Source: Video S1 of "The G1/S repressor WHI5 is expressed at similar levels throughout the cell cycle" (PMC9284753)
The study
The author images single WHI5 mRNA molecules in live budding yeast (Saccharomyces cerevisiae, BY4741 background) to ask how the amount of this mRNA relates to cell cycle stage. In the tagged strain, WHI5 carries 12 PP7 RNA hairpins, which are bound by a plasmid-expressed PP7 coat protein fused to two yeGFPs.

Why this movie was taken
It is one of the controls. The cells are wild type, with neither the PP7 hairpin tag nor the yeGFP plasmid, so no fluorescent marker is present. They come from an asynchronous log-phase culture in SC + 2% glucose. It is a raw scanning Number and Brightness (sN&B) time series: repeated raster scans of one field, 488 nm excitation at 1–2 µW, 64 µs pixel dwell time, depth of field under 0.8 µm, so only a cross section of each cell is imaged. Single panel, 30 × 30 µm (256 × 256 pixels, about 0.12 µm per pixel). The companion movies of the other strains use the same intensity scale. Frame interval not stated; no clock or scale bar in the sampled frames.

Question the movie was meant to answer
What signal, if any, is detected in cells without tag or yeGFP under these settings, and how is it distributed in space and time?

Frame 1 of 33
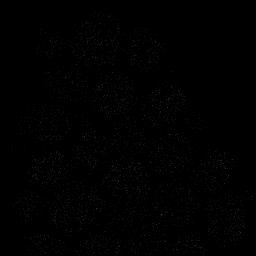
These budding yeast make their normal WHI5 mRNA, but nothing in them can make it visible. WHI5 encodes the G1/S inhibitor that holds back SBF-driven transcription until the cell commits to division. In the tagged strain, coat protein-yeGFP binds the hairpins on each transcript and turns it into a bright, mobile particle moving through a pool of unbound coat protein-yeGFP; these wild-type cells lack both parts. Anything they emit under 488 nm light must therefore come from their own molecules, which sets only the lowest layer of background: the unbound yeGFP adds its own.

At the start that layer is very low but not zero. The cells give off sparse, dim photons, grouped into roughly round patches mostly about 4–6 µm across, the size of yeast cells cut at various heights, while the cell-free medium beside the cluster is essentially black. This suggests weak autofluorescence from the cells rather than detector noise alone, which would fill the medium too. Oxidised flavins, many of them in mitochondrial flavoproteins, are the probable source; they fluoresce near 535 nm in other yeast work (PMC6303410), though this frame cannot identify them. No cell holds a distinct bright particle, and the fine grain, probably photon noise altered by video compression, should not be read as single molecules. Cell cycle stage cannot be read from one such scan.

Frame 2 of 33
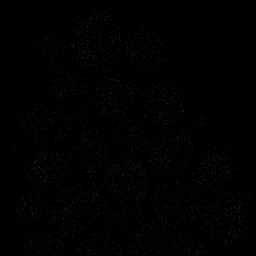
The cells did not visibly change. The same cell-sized patches glow in the same places, at about the same faint level, and the medium beside the cluster stays dark. This repeat supports the earlier reading: the light comes from molecules spread through each cell, probably flavins, and the cells are holding still.

Within each cell, the individual bright grains do not recur: those of the first scan are gone and others appear elsewhere. Random arrival of very few photons from a steady, diffuse source would produce this. Failure to recur does not by itself rule out single molecules, because at 64 µs per pixel a full scan takes at least about 4 s, long enough for a real mRNA to diffuse away. The stronger argument is that no cell holds a compact spot clearly brighter than its surroundings, as a transcript carrying many yeGFPs should be. Two scans are too few to judge bleaching or slow metabolic change.

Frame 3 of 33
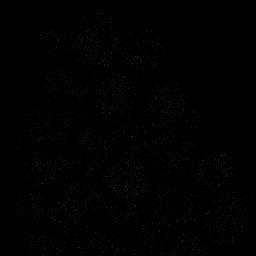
The cells hold the same places, but their glow may already be weakening: summed over the field, they emit about a tenth less than in the first scan, a loss too small to notice in any one patch. Slight bleaching of the probable flavins would do this, though three scans cannot establish a trend. The same cell-sized patches recur while the medium beside the cluster stays dark, which still favours a source spread through each cell.

One cell near the edge of the cluster shows a small, loose group of slightly brighter grains that the previous scan lacked. It cannot be a labelled WHI5 transcript, because these cells have neither hairpins nor yeGFP. Chance clumping of few photons is the simplest explanation. A flavin-rich mitochondrion drifting into the optical section, less than 0.8 µm deep, is possible, but one appearance cannot show it. The group is useful as a caution: untagged cells can produce brief, weak clusters, so a real mRNA has to be brighter and more compact than this.

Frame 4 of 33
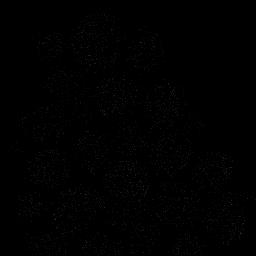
The cells keep their places and their faint glow, and the total light holds at about nine tenths of its starting level. The loose group of brighter grains seen in one edge cell last time has not persisted. That cell is again dim and evenly speckled, which fits chance photon clumping. It does not rule out a weak fixed structure, because a steady source this dim would deliver so few photons that it should often be missed in a single scan, and a mitochondrion could also have drifted out of so thin a section.

Other cells now show equally faint clusters in new places, some with a regular checkered texture that comes from video compression rather than from organelles. None is compact or bright enough to mimic a transcript carrying many yeGFPs. The early fall in light exceeds the few per cent by which the field total varies between scans, so slight bleaching is possible, although four scans are a short run.

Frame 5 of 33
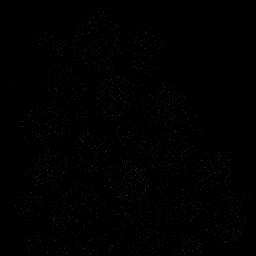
The cells stay in place while their summed light falls to about seven eighths of its starting level, more than scan-to-scan variation explains. Slow bleaching of the probable flavins is the likeliest cause, though a redox shift is not excluded. Both the open medium and several gaps within the cluster stay nearly black, as expected if the signal comes from the cells' own molecules.

The weak clusters of the last scan have gone. The cell in the lower middle of the cluster has been the brightest per area in all five scans, so it probably holds more flavin or is cut nearer its middle. It now has slightly more grains along one side and at its lower edge. In yeast, mitochondria often lie near the cell cortex, so a peripheral flavin signal would be plausible, but this arc's short stripes look like compression and it would have to recur to count as structure. The cell at the right edge has a better candidate: its outer border has averaged nearly twice the cell's own brightness. No compact, transcript-like particle appears.

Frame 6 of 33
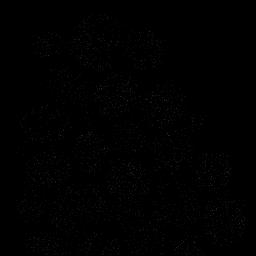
The cells hold their positions, and their summed light stays at about seven eighths of the starting level, with the medium still dark. The arc along one side and lower edge of the lower-middle cell has not recurred. Its grains now lie mostly in its upper half, so this scan gives no support for a fixed layer of flavin-rich mitochondria at that cell's cortex.

That cell, the upper-central cell and the one at the right edge of the cluster are the three brightest per area here, and all three have been among the brighter cells since the first scan, even though their individual grains move. Such a steady ranking is unlikely to be chance. They may hold more flavin, or the thin optical section may cut them nearer their middle; position in the section and content cannot be told apart in one plane. Parts of some other cells look emptier, but compression can erase such weak signal, so empty areas alone do not show bleaching; the lower total is the better evidence. Still no cell contains a compact, transcript-like particle.

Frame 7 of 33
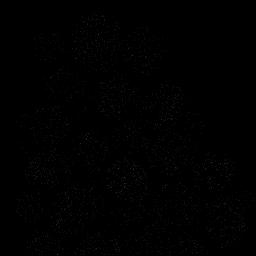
The cells hold their positions while their summed light slips to a little over four fifths of its starting value, so a slow loss, probably flavin bleaching, is becoming clear. The lower-middle cell has been the brightest per area in six of seven scans, with its grains now spread over most of its cross section, and the right-edge cell remains among the brightest. Since the grains move while the ranking persists, a real difference between cells is likely: more flavin, or a section nearer the cell's middle. Neither can be tied to cell cycle stage here.

A cell left of the cluster's centre has a small, loose group of grains in its upper part, within about 1 µm of a group in the last scan; both are about three times that cell's average. A flavin-rich mitochondrion could recur like this, but so could chance over only two scans, and the group is too dim and scattered to resemble a yeGFP-coated transcript.

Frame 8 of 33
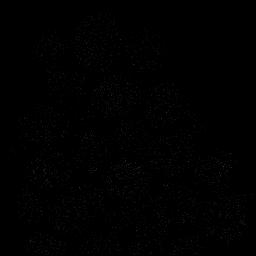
The cells stay in place and their summed light remains about a sixth below its starting level, in keeping with slow bleaching of the probable flavins. The lower-middle cell is again the brightest per area, with its grains back mainly in the upper half. The cell at the right edge is grainy too, mostly at its outer border, where it has been brighter than its own average in every scan so far. That repetition suggests a fixed source there, probably flavin-rich mitochondria near the cortex.

The loose group in the cell left of the cluster's centre has become more scattered, but its area still carries more than twice that cell's average, for a third scan. This modestly favours a real structure. Near the lower end of the same cell, a short stack of parallel stripes about 1 µm wide appears where the last scan was nearly dark, and close to where the second scan also had a bright patch. Its regular form shows a few photons reshaped by compression, but their place may still be meaningful. Without hairpins or yeGFP it cannot be a labelled transcript.

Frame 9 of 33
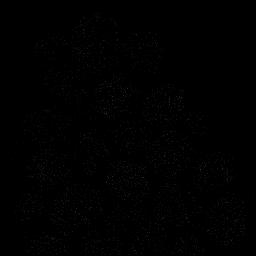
The cells hold their positions, the medium stays dark, and the summed light is now about a fifth below its start, consistent with slow bleaching. The stack of stripes near the lower end of the cell left of the cluster's centre has lost its striped form, which was compression, but the same place still carries more than twice that cell's average. A dim autofluorescent structure at this end of the cell is therefore possible.

The lower-middle cell is again the brightest per area, with grains across most of its section. The right-edge cell is less prominent, and its grains have moved from the outer border to the inner side and the lower outer edge. Two cells higher in the cluster are almost as bright, as they have been in most scans, so several cells, not one, stand above the rest in flavin content or in how centrally they are cut.

One of those upper cells has a small group of grains at its border with the medium. A cortical mitochondrion could sit there, but the group's straight outer edge looks like a compression block. It is also too loose and dim to resemble a yeGFP-coated transcript.

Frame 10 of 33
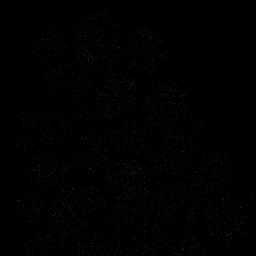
The cells hold their positions, the medium stays dark, and the summed light remains about a fifth below its start. The small group at the upper cell's border with the medium has gone, and that cell's grains now follow a rounder outline, so its straight outer edge was probably compression and not cortical mitochondria.

The lower-middle cell is again the brightest per area, with its left-hand group lost and the grains spread across the section. The right-edge cell has dropped to about the level of its neighbours, and its outer border is dim for the first time. After eight scans among the brighter cells, one low scan is more likely flicker, or a small shift in the section, than proof that the earlier ranking was chance. The two upper cells are still next in brightness.

In the cell left of the cluster's centre, the lower end is brighter than the cell's average for a third scan running. A cell at the left of the cluster has a short, curved row of grains. A mitochondrial tubule could look like this, but one faint appearance is no more than flicker. No compact, transcript-like particle appears.

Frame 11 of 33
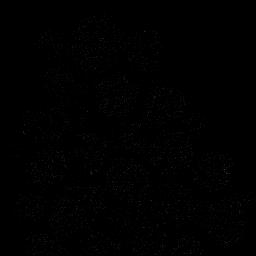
The cells hold their positions as their summed light falls to about three quarters of its start. The lower-middle cell has dipped from about one and a half times the average cell brightness to about one and a quarter, though it still ranks among the top three. Gradual bleaching would not produce so abrupt a dip in one cell; photon flicker or a small shift of the cell in the thin section fits better.

The curved row in the left-hand cell has not recurred, which argues against a bright, stable mitochondrial tubule. In the cell left of the cluster's centre, the lower group is four times the cell's average, its strongest so far, and has now recurred in the same place for four scans. Independent chance clumps should not keep returning to one spot, so this is probably a real autofluorescent structure, perhaps a flavin-rich mitochondrion held near the cell's end. The right-edge cell is also bright again at its outer border, where it has been brighter than its own average in ten of eleven scans, so a fixed source is likely there too. Neither is compact or bright enough to resemble a labelled transcript.

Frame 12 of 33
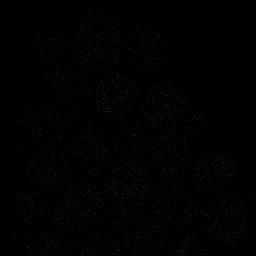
The cells hold their positions, with summed light about a fifth below its start, and the lower-middle cell is again brighter than most neighbours after one dimmer scan. So quick a recovery argues against irreversible bleaching as the cause of that dip. Photon flicker explains it most simply, though a slight shift in the thin section would also do so. Its standing over twelve scans makes a real excess of flavin, or a more central section, likely.

In the cell left of the cluster's centre, the upper group has weakened, while the lower one again lies in nearly the same place, now as faint slanted streaks. The streaks' shape is compression, but the repeated place supports a lasting structure, perhaps a slow, flavin-rich mitochondrion. The right-edge cell's outer border is less marked than last time but still about twice the cell's average. The upper-central cell has a bright little cluster at its lower edge. Its evenly spaced dots look like compression, but this edge was also bright three scans ago, so a second weak source may sit there. It cannot be a labelled transcript in this strain.

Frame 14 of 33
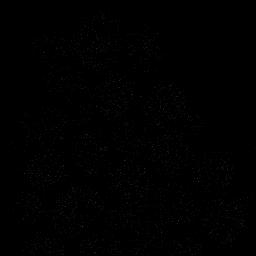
The cells hold their positions while their summed light settles near three quarters of its starting level, a decline best explained by bleaching of their own fluorophores, probably flavins. The lower-middle and upper-central cells have both lost some of their graininess relative to the rest, while a cell at the left of the cluster is as grainy as before; chance or small differences in section height fit such unequal changes better than the general fading. The dotted cluster at the upper-central cell's lower edge has lost its regular form, but the place stays about two and a half times as bright as the cell, so it does not look like a single fluctuation.

In the cell left of the cluster's centre, the lower group again lies in nearly the same place, with altered grains, about three times the cell's average. A slow, flavin-rich mitochondrion or another autofluorescent structure is now the better reading. The right-edge cell's new evenly spaced dots look like compression. None could pass for a compact, yeGFP-coated transcript.

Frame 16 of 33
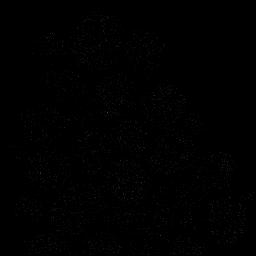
The cells keep their positions at about the midpoint of the series, with summed light a little over three quarters of its start; the fast early loss has slowed, as bleaching of an easily bleached part of the flavin pool could do. The upper-central cell has the closest thing yet to a point: the brightest single grain so far, at its lower edge. It sits exactly where this cell has been two to three times brighter than its own average for five scans. The grain itself is a chance peak, but it rides on a lasting source, perhaps a flavin-rich mitochondrion near the cortex. It cannot be a labelled WHI5 transcript, so one small grain alone is not enough to call an mRNA in the tagged strain.

In the cell left of the cluster's centre, the lower group is weaker but still about twice the cell's average. The lower-middle cell is grainy again, mainly in its lower half. The right-edge cell's dotted patch has gone, and its grains gather in the upper outer part, where they have been before.

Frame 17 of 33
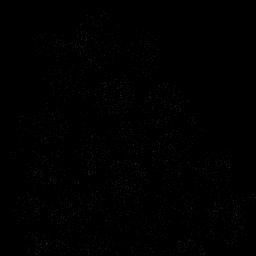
The cells hold their positions with summed light about three quarters of its start, and the upper-central cell has lost the compact point at its lower edge. That edge is now nearly dark while faint grains fill the cell's upper part. After five scans brighter than the cell's average, one dark scan fits a weak source that gave few photons this time, or an organelle that briefly left the thin section. The lesson for the tagged strain is that cells without hairpins or yeGFP can produce a point-like flash lasting one scan, so a transcript has to exceed this in brightness, not just look compact.

The lower-middle cell remains the brightest per area, its grains spread from the lower half across the section, as a diffuse source would allow. In the cell left of the cluster's centre, the group near the lower end is back at more than four times the cell's average. Its bracket-like form is compression, but its return to the same place supports a lasting structure, perhaps a slow mitochondrion.

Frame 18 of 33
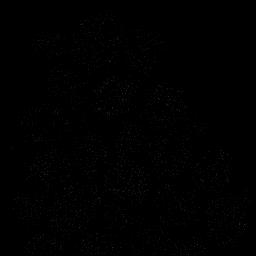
The cells hold their positions, and their summed light is now a quarter below its start, a slow loss that fits flavin bleaching. The bracket-like group near the lower end of the cell left of the cluster's centre has dispersed, leaving that place less than twice the cell's average. A lasting source this weak should vary so much by chance, so one dimmer scan does little against it. The lower-middle cell remains the brightest per area, its grains now denser toward the lower right.

In the upper-central cell, grains now lie mostly around the periphery, with a dimmer middle. A vacuole, which should hold little flavoprotein, could leave such a gap, but the last scan had grains there, so chance is the simpler reading. Its lower edge is brighter than its average again, which revives the weak source seen there before. The lattice of dots and short stripes is compression. No cell holds a spot bright enough to mimic a yeGFP-coated transcript.

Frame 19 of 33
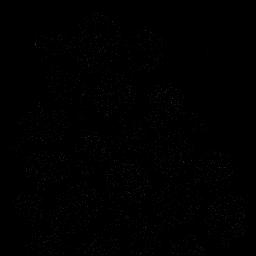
The cells hold their positions while their summed light edges down to a little under three quarters of its start, so the probable flavins are still fading slowly. The upper-central cell has lost its ring-like pattern: faint grains reach into its formerly dimmer middle, which favours chance over a vacuole excluding flavoprotein, while its lower edge stays nearly three times as bright as the cell. The lower-middle cell is still the brightest per area, although it has lost the denser lower-right area.

A cell at the upper left of the cluster has a small, short streak at its outer edge, the brightest small patch in this scan. A cortical mitochondrion could sit there, but a single appearance fits a few chance photons just as well, and it cannot be a labelled WHI5 transcript. The straight dotted rows across the right-edge cell are probably compression, not organelles.

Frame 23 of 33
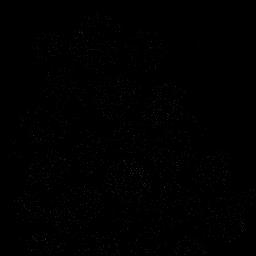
The cells hold their positions over these four scans, about two-thirds of the way through the series, while their summed light drifts to about 70% of its start. Almost every cell takes part, so this slow fading is probably bleaching of their own fluorophores.

The lower-middle cell is again the brightest in three of the four scans, which fits a lasting excess of flavin or a more central section. Its brighter grains reach the right side, then the upper right, where they now form a dotted group about 2 µm wide. A mitochondrion could drift this way, but the group's regular lattice looks like few photons reshaped by compression, and its grains do not form one compact, transcript-like spot.

In the cell left of the cluster's centre, the lower end stays at two to three times the cell's average throughout, so a structure held there remains likely. The upper-central cell's lower edge was bright in the first of these scans, then mostly faded into the cell. The short streak at the upper-left cell's outer edge disappeared by the next scan and did not return, which argues against a stationary cortical mitochondrion there. The right-edge cell has lost its dotted rows and is now evenly speckled.

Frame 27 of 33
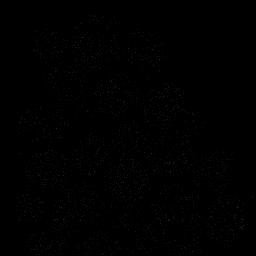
The cells hold their positions and their summed light stays near 70% of its start, so the fading has nearly levelled off: either the easily bleached part of the probable flavin pool has been used up, or loss is balanced by fresh fluorophore. The cell left of the cluster's centre keeps its small group near the lower end. It is strongest in the first two of these scans, about four times the cell's average, nearly lost in the third, and back as a bracket-like group in the last, always within about 0.6 µm. A source held at this end of the cell is now well supported. Mitochondria tethered to the mother cell's cortex or tip are known in budding yeast (PMC5766657), so a flavin-rich one is a good candidate, though nothing here identifies it. It is far too weak to mimic a yeGFP-coated transcript.

The lower-middle cell lost its dotted group by the next scan, and its grains then moved about, as expected of a diffuse source. The upper-central cell was the brightest in the first two of these scans, and the lower-middle cell leads again in the last, so both still stand above most neighbours.

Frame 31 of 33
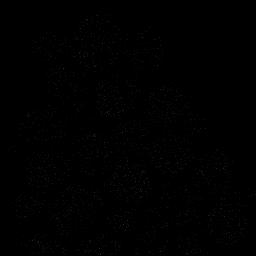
The cells hold their positions near the end of the series, with summed light at two thirds to seven tenths of its start, so their autofluorescence, probably from flavins, remains the only signal and is fading only slowly. The lower-middle cell is the brightest in the last three of these scans, with its grains shifting toward the right side, so more flavin or a more central section remains likely. The upper-central cell brightens at its lower edge in the last scan, where it was repeatedly bright earlier, while the cell to its right grows dimmer and more even.

In the cell left of the cluster's centre, the lower group stays strong for two scans and then weakens to less than twice the cell's average, without leaving its place. The right-edge cell's outer border, in contrast, is two to nearly four times as bright as that cell in all four scans. Both fit small autofluorescent structures held near the cortex, probably mitochondria.

A cell just below the lower-middle one has gained a loose group about 1.5 µm wide, absent one scan earlier. It cannot be a labelled WHI5 transcript, and a single appearance fits clumped photons.

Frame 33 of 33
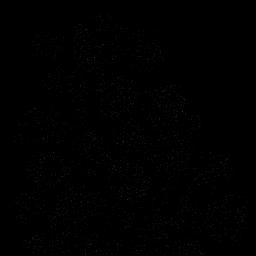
The cells finish where they began but dimmer: they hold their positions, and their summed light ends about a third below the first scan, with all but the smallest, bud-sized profile weaker than at the start. Their outlines stay as sharp, so defocus is unlikely and bleaching of the probable flavins is the best explanation, though a redox shift is not excluded. The loose group below the lower-middle cell was gone by the next scan, as clumped photons would be. The cell to the right of the upper-central one became grainier again, first at its upper left and lower edge and then toward its right side, so its recent dimming was flicker. The lower-middle cell stays among the brightest to the end. In the cell left of the cluster's centre, the group near the lower end is weak but still above the cell's average, as in nearly every scan.

Two faint specks appeared briefly in the medium, so not every count comes from cells, but most do. Untagged cells thus produced a dim, slowly fading glow, a few weak structures held near the cell edge, and no bright, mobile, transcript-like particle. A real WHI5 mRNA must exceed this background as well as the glow of unbound coat protein-yeGFP.

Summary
These wild-type yeast transcribe an untagged WHI5 gene. Its product, Whi5, restrains SBF-driven transcription until the cell commits to division. Without PP7 hairpins or coat protein-yeGFP, the mRNA is invisible, so light from the cells must come from their own molecules, probably flavins, many of them mitochondrial.

From frame 1 to frame 33, the cells held their positions and gave off a faint glow in cell-sized areas, while the open medium stayed almost black. The glow faded by about a third, quickly at first and then slowly, in almost every cell. Individual grains changed from scan to scan, as expected of few photons. Summed over the series, however, the glow has structure: the lower-middle cell was the brightest per area in 23 of 33 scans, and several cells had small bright places near their edge that kept returning. The brightest single grain (frame 16) sat on one of them.

No interval is given. If each frame is one scan, the dwell time implies at least about 2.3 minutes, too short to expect visible progress through a cell cycle usually lasting about 90 minutes.

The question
Untagged cells give a very weak signal, about 97% of it from the cells, mostly diffuse but about twice as strong at a few fixed places near the cell edge. In time it flickers from scan to scan on top of a shared, slow decline. No bright, mobile, transcript-like particle appears. Frames 1, 6, 11, 18 and 33 show this best, and frames 16–17 show the most spot-like exception.

The companion movies put this in scale. Tagged cells without yeGFP look alike: dim, fading, with weak bright places at the cell edge. Cells with coat protein-yeGFP are diffusely lit and, on the same display scale, at least about 30 times brighter on average, so autofluorescence is a small part of their signal in all but the dimmest cells. Exact ratios and decay sizes are uncertain, because compression alters the weakest signal and the brightest cells saturate. The movie cannot identify the source.

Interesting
1. *The glow bleaches.* Total light fell to about 0.70 of its start (last three scans against first three), with 23 of 24 cell profiles dimmer and cell outlines still sharp. The three companion movies also dim, by 15–39%. Confidence is high that the signal declines and moderate that bleaching is the cause; a light-driven redox shift is the main alternative. Repeating at several laser powers with a dark recovery period would separate them. It matters because even a small loss of signal biases brightness analysis (PMC4018325).

2. *Small autofluorescent structures sit near the cell edge.* The lower end of the cell left of centre exceeds its cell's average in 32 of 33 scans, as does the right-edge cell's outer border; the upper-central cell's lower edge does so in 30 and is strongest in frames 12–20. Places chosen from odd scans are equally bright in even ones. Mitochondria tethered at the cortex (PMC5766657) are a good candidate. Confidence is high that the places are real and low to moderate that they are mitochondria. A far-red mitochondrial dye would test it, as would rho-zero cells, though losing respiration also changes overall flavin state.

3. *Cells differ in autofluorescence.* The lower-middle cell is about 1.4 times the average cell and never falls below fifth of 24. It may hold more flavin or be sectioned nearer its middle. Confidence is high for the difference and low for the cause. In single yeast, flavin fluorescence cycles along with growth and division (PMC6303410), so a z-stack with a cell cycle marker in a separate channel would be worth doing.

